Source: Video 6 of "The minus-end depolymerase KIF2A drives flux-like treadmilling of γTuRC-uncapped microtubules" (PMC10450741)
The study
The authors use purified proteins and TIRF microscopy, with no cells, to ask how microtubule nucleation and depolymerization are coordinated at spindle poles. They combine the human nucleator γTuRC, the kinesin-13 KIF2A and the severing enzyme spastin with pig brain tubulin.

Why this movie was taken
It is part of the tests of KIF2A and spastin added together to microtubules nucleated by γTuRC fixed to the glass. The mix holds 11 µM tubulin (5.4% Cy5-labelled; microtubules magenta), 20 nM mScarlet-KIF2A (cyan) and 100 nM unlabelled spastin, which is not visible. The caption gives no colour for γTuRC. Imaging is at 33°C, with methylcellulose holding microtubules near the surface. Two panels sit side by side, each with its own min:s clock: the left starts at 00:00, the right at 15:00, and both read 20:00 in the last frame. They probably match the two examples of the related figure, but this is not stated. Scale bars 2 µm.

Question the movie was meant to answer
What happens to γTuRC-nucleated microtubules, along their length and at their ends, when KIF2A and spastin are both present?

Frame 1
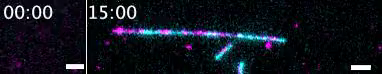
ΓTuRC fixed to the glass is a ring-shaped template from which αβ-tubulin polymerizes. It normally stays on as a cap at the minus end while the plus end grows outward. KIF2A, a kinesin-13, does not walk like a transport motor; it uses ATP to bend terminal protofilaments and strip tubulin from ends. Spastin, unseen here, pulls tubulin out of the lattice by its C-terminal tails, and free tubulin can refill the damage unless the microtubule breaks. Each cut would create a new plus end and a minus end without a γTuRC cap. The experiment asks whether KIF2A can exploit such ends, and what happens to the γTuRC-held part.

At the start of the left recording, no microtubule has formed yet, only faint tubulin specks. By 15 min in the right panel, polymer has outlasted exposure to both enzymes: one microtubule spans roughly 17 µm without an obvious break. KIF2A decorates it in patches, showing lattice binding as well as any end binding. Nearby lies a roughly 2 µm microtubule with KIF2A concentrated at one end, possibly an exposed minus end. It could be a severed fragment or a young microtubule; one frame reveals neither origin nor polarity, and γTuRC positions are not identifiable.

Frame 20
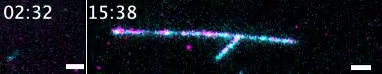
Growth at one end of each microtubule is outpacing any loss, with no visible cut. The long microtubule adds just over 1 µm in 38 s, about 1.8 µm/min. Its short neighbour also adds about 1 µm, but within the first 24 s, until its tip merges with the long one and can no longer be followed; some of that fast advance may be the tip settling onto the glass. Both opposite ends stay put. The growing ends are probably plus ends, and the stationary ones are consistent with γTuRC-capped minus ends. This weakens the earlier idea that the short microtubule's KIF2A-rich end was an exposed minus end: it does not shrink, and KIF2A coats the whole lattice about evenly, that end being mainly poor in labelled tubulin. KIF2A's shifting patches suggest binding turnover or diffusion.

A third microtubule at the field's edge creeps forward, then loses all of its visible 1.5 µm between 15:30 and 15:36, about 15 µm/min. That is probably a catastrophe, though detachment cannot be excluded. In the early recording, a KIF2A spot appears by 00:32 at one site and becomes a stub about 1 µm long, probably a nascent microtubule, although its tubulin signal is weak.

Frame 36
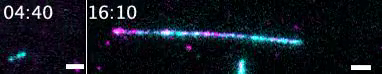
The short microtubule undergoes catastrophe and disappears. Its tip still touches the long one at 15:58, then its outer, probably plus, end retreats while the opposite end stays put. Roughly 3 µm vanishes in about 10 s, near 15-20 µm/min, leaving a last KIF2A-coated remnant at the stationary end at 16:08 and nothing by 16:10. Such one-directional loss fits loss of the stabilizing GTP-tubulin cap and needs no spastin cut. KIF2A probably promotes it, but the trigger is unseen, and a retained γTuRC would be invisible.

The long microtubule continues growing at about 1 µm/min, its opposite end stable and its lattice unbroken; KIF2A enriched near the growing end does not stop it.

At the field's edge, a microtubule regrows along the line where the third one shrank, about 1.4 µm in 32 s. This favours catastrophe over detachment earlier, with rescue or renucleation from the same site beyond the field.

In the early recording, the KIF2A-coated stub stays at one site but its visible length jumps: it nearly fades around 03:12, and a rod of about 2 µm appears for single frames at 02:40 and 04:40, pointing in slightly different directions. A short microtubule held at that site and swinging in and out of the TIRF layer fits better than repeated growth and loss within 8 s.

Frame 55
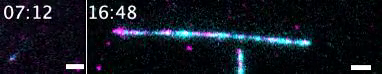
Growth continues under KIF2A and spastin, with no collapse in this interval. The long microtubule adds nearly 1 µm at its probable plus end in 38 s, about 1.4 µm/min, while its opposite end holds. A faint stretch near the stationary end produces no visible break or retreat, so sparse tubulin labelling and uneven KIF2A binding explain it as well as spastin damage does. KIF2A's patches keep rearranging, consistent with reversible lattice binding.

The regrowing edge microtubule extends about 0.9 µm between 16:16 and 16:36, then nearly stalls short of the long one. KIF2A covers it up to near its tip, so lattice binding alone does not prevent elongation.

In the early recording, only a KIF2A spot remains by 04:48 of the rod seen a frame earlier, and that spot stays at the same site in nearly every frame through 07:12, with a faint streak of 1-2 µm pointing away from it at times. The fixed site is probably a γTuRC. Because the spot persists while the streak comes and goes within seconds, an anchored microtubule tilted away from the glass is likelier than repeated nucleation, although brief growth and loss cannot be excluded.

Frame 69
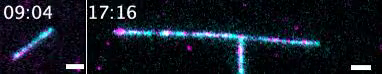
A microtubule about 5.5 µm long now lies along the glass in the early recording, and it probably swung into view rather than grew so quickly. A streak of roughly 1 µm at 08:24 becomes a faint line of 3-4 µm at 08:48, fades again at 08:56, and is bright along its whole length by 09:04. The jump of several micrometres within 8 s is far beyond the growth rate of the long microtubule. TIRF excites only near-surface fluorophores, so a microtubule anchored at one end, plausibly by γTuRC, could have been elongating while tilted upward; γTuRC-nucleated microtubules have been seen to grow out of the TIRF layer and later align with the glass, still anchored (PMC7280788). Its base coincides with the site that held the KIF2A spot, which supports one microtubule anchored there for much of the recording. KIF2A coats it to its outer end.

The long microtubule adds about 0.8 µm at its probable plus end, its other end fixed. The edge microtubule resumes growth, adding about 1.2 µm in 28 s until it meets the long one. Faint lattice stretches flicker without ends separating, so no severing is evident.

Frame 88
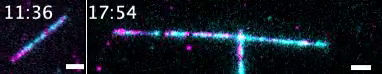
The long microtubule has probably been cut by spastin, the first good case in this movie. At 17:46 a gap opens in its lattice about 4.7 µm from the stationary end, and by 17:48 both tubulin and KIF2A fall to under a tenth of the lattice signal across about 0.5 µm. The stretch was labelled and steady until then, so sparse labelling explains the change poorly. KIF2A sits at the edge facing the stationary end; by the inferred polarity, this is a new plus end, and the opposite edge an uncapped minus end. By 17:54 the inner edge has already crept outward by roughly 0.3 µm, while the outer edge has barely moved. The far plus end still adds nearly 1 µm, and the edge microtubule grows slightly past the crossing.

The early microtubule elongates from about 5.5 to 8 µm, near 1 µm/min, almost entirely at one end. This ordinary rate supports its earlier swing into view. KIF2A gathers intermittently at the advancing tip without stopping growth.

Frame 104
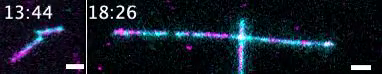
Spastin probably cuts the early microtubule here, the clearest severing so far. Its lattice thins by 12:48, about 3 µm from the stationary end, with KIF2A bright on both sides, and it kinks there by 13:12. By 13:44 two stretches of roughly 4 and 3 µm lie offset and slightly overlapping. Tubulin removal probably weakened this site, although bending stress may have contributed. KIF2A marks the facing ends, but whether it strips the outer piece's presumably uncapped minus end is not yet testable. Meanwhile the outer tip stops growing near 8 µm at 12:08 and falls back to about 6 µm by 13:04, probably plus-end shortening, then recovers to nearly 7 µm in 16 s, fast enough that tilting probably contributes.

The long microtubule strengthens the cut reading, because its gap travels outward instead of flickering in place. The inner edge advances about 0.9 µm and the facing edge retreats about 0.8 µm between 17:54 and 18:26, with tubulin marks beyond the gap vanishing as the edge reaches them while more distant marks stay still. The gap sometimes narrows below what the microscope resolves. A growing new plus end following a shrinking uncapped minus end fits this, with KIF2A the likely depolymerizer. Its far end adds about 0.6 µm, while the edge microtubule grows about 1 µm past the crossing.

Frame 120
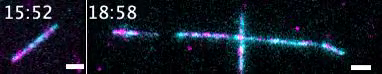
Spastin's cut of the early microtubule now looks real, and the piece still held at its stationary end survives and keeps growing. The outer piece comes loose, slides and pivots across the stump, stays near 3 µm until about 14:40, shortens to roughly 2 µm by 15:12 and a KIF2A-rich spot by 15:28, and is gone by 15:36. KIF2A gathers at its inner, presumably uncapped minus end, but drifting or tilting out of the TIRF layer could also explain the loss. The stump grows from about 4 to 6 µm, near 1 µm/min, so the cut left a plus end able to elongate despite KIF2A.

On the long microtubule, the gap is too narrow to see from 18:34 to 18:52, probably because the new plus end has caught up with the slower minus end; whether they rejoin is unresolved. A KIF2A-rich spot still marks the minus-end site. At 18:54-18:56 a gap reappears beside that spot, and by 18:58 the inner edge has dropped back more than 1 µm in 2 s while the outer edge stays put. This looks like catastrophe of the held piece's plus end rather than a second cut, although lifting off the glass could add to so fast a loss. The far end adds about 1 µm and bends from 18:54, as if the outer piece were freer.

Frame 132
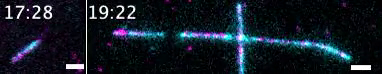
The long microtubule's cut ends now behave oppositely: the held end shrinks and is rescued, while the facing end keeps receding. The inner piece loses nearly another 1 µm by 19:02, then stops and regrows from its plus end by about 1.3 µm by 19:22, leaving it some 0.4 µm longer than at 18:58. The abrupt reversal is a rescue, which in other work is favoured by GTP-tubulin that spastin's damage lets into the lattice (PMC13229199); that cause is a guess here. The facing edge, the inferred uncapped minus end, recedes about 0.4 µm, near 1 µm/min, while lattice landmarks hold position, so the outer piece is not simply sliding away. The gap therefore stays open but moves outward. KIF2A concentrated at that edge early on, fitting slow minus-end stripping, though its enrichment later fades. The outer piece's far plus end still elongates and bends, and the crossing microtubule adds about 1 µm.

In the early recording, the stump grows from about 6 to 7 µm by 16:56, then loses about 3.5 µm by 17:28, roughly 6-7 µm/min, from its probable plus end only. Catastrophe is likely, although a faint trail beyond the tip leaves partial tilting possible.

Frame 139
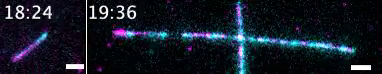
Both γTuRC-side stumps left by the cuts keep elongating despite KIF2A. On the long microtubule, the inner piece adds about 0.5 µm in 14 s, near 2 µm/min, from its new plus end, where KIF2A is often bright. The facing, presumably uncapped minus end recedes by at most 0.2 µm, barely beyond flicker, so the gap narrows slightly. KIF2A is not persistently concentrated there, and this interval adds little support for rapid minus-end stripping.

The outer piece straightens within seconds, its far tip swinging sideways by about 1 µm. This probably reflects elastic relaxation and thermal motion of a loosely held end. Its contour length barely changes, so the tip's apparent advance is mostly straightening.

In the early recording, the stump stops shrinking and regrows from about 4 to 5 µm in 56 s, consistent with rescue at its plus end. However, faint signal already lay ahead of that tip at 17:36, so some of the recovery could be polymer settling back toward the glass.

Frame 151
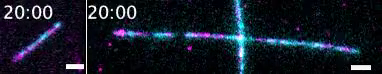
Both stumps left by the cuts keep growing from their plus ends to the end of the recording, so severing shortens a γTuRC-held microtubule without stopping its regrowth. The early stump extends steadily from about 5 to 6.5 µm in 96 s, roughly 1 µm/min, with its base essentially fixed. This gradual advance strengthens the earlier reading of rescue over polymer settling toward the glass. KIF2A is often bright at that tip, yet does not halt it.

On the long microtubule, the inner piece adds about 0.5 µm in 24 s. The facing, presumably uncapped minus end recedes about 0.3 µm. Tubulin marks in the outer piece do not shift outward with it, so this is loss of polymer from the end, not sliding, and it continues the retreat under way since the cut. The far tip advances by a similar 0.4 µm, so this piece gains at one end about what it loses at the other, the balance expected of treadmilling. The opposite, γTuRC-side end of the microtubule stays put, consistent with capping protecting it. A dim stretch beyond the crossing at 20:00 is too brief to call another cut.

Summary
ΓTuRC starts microtubules and probably stays as a minus-end cap while the plus end grows. Spastin can cut the lattice, giving the held piece a new plus end and the outer piece an uncapped minus end open to KIF2A. The system first mostly grew: the long microtubule added about 1-2 µm/min at one end, with its base fixed and KIF2A patches shifting along it. A short neighbour vanished from its outer end between 15:58 and 16:10, probably by catastrophe. The early microtubule lay clearly in view from 09:04, thinned at 12:48, kinked by 13:12 and was in two pieces by 13:44. Its outer piece was gone by 15:36, while the held stump grew, shrank by 17:28 and regrew to about 6.5 µm. The long microtubule was probably cut at 17:46. The gap then travelled outward as the held piece grew and the facing end receded, closed from view at 18:34-18:52, and widened to 2 µm after 18:56 when the held piece's plus end collapsed. That piece was rescued at about 19:02 and regrew to the end.

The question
The movie answers in large part. Microtubules are cut along their length, shown by the offset pieces at 13:44 and the gap that opens at 17:46. Held stumps keep their bases in place and grow from the cut, with catastrophes and rescues. On the long microtubule the opposite edge, the inferred uncapped minus end, retreats about 2 µm from 17:46 to 20:00, near 1 µm/min. Tubulin marks farther along do not move outward, so this is end loss, not sliding, and with growth at the far end it amounts to treadmilling. Spastin-cut minus ends are stable without a depolymerase (PMC13229199), so KIF2A is the likely cause. The early outer piece's loss could also be detachment. Polarity and γTuRC position are inferred, only two cuts are seen, and this movie contains no single-enzyme control, so it cannot itself assign each protein's share.

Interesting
1. The long microtubule's gap closes from view at 18:34-18:52 as the growing plus end catches the slower minus end, then reopens there. The ends may have rejoined, or only abutted or passed each other; the far end's bend starting as the gap reopens hints at a mechanical link. Confidence is low. Adding differently labelled tubulin after a cut, with faster imaging, would show whether the lattice becomes continuous.

2. New plus ends on both held stumps grow soon after cutting, although cutting should expose GDP-tubulin lattice. In other work, GTP-tubulin incorporated during spastin's damage stabilizes many new plus ends, about two thirds at 12 µM tubulin (PMC13229199). Growth here is fairly certain; that cause is a guess. Compare laser cuts with spastin cuts, and image labelled spastin.

3. The long microtubule's stationary base carries about twice the lattice's tubulin signal but near-ordinary KIF2A except at its very tip; the early one's is tubulin-rich with somewhat less KIF2A; the short one's is tubulin-poor with ordinary KIF2A. KIF2A exclusion by γTuRC is therefore not shown, and a tubulin aggregate or uneven labelling could explain the differences. Measure KIF2A on capped and uncapped minus ends using separately labelled γTuRC.

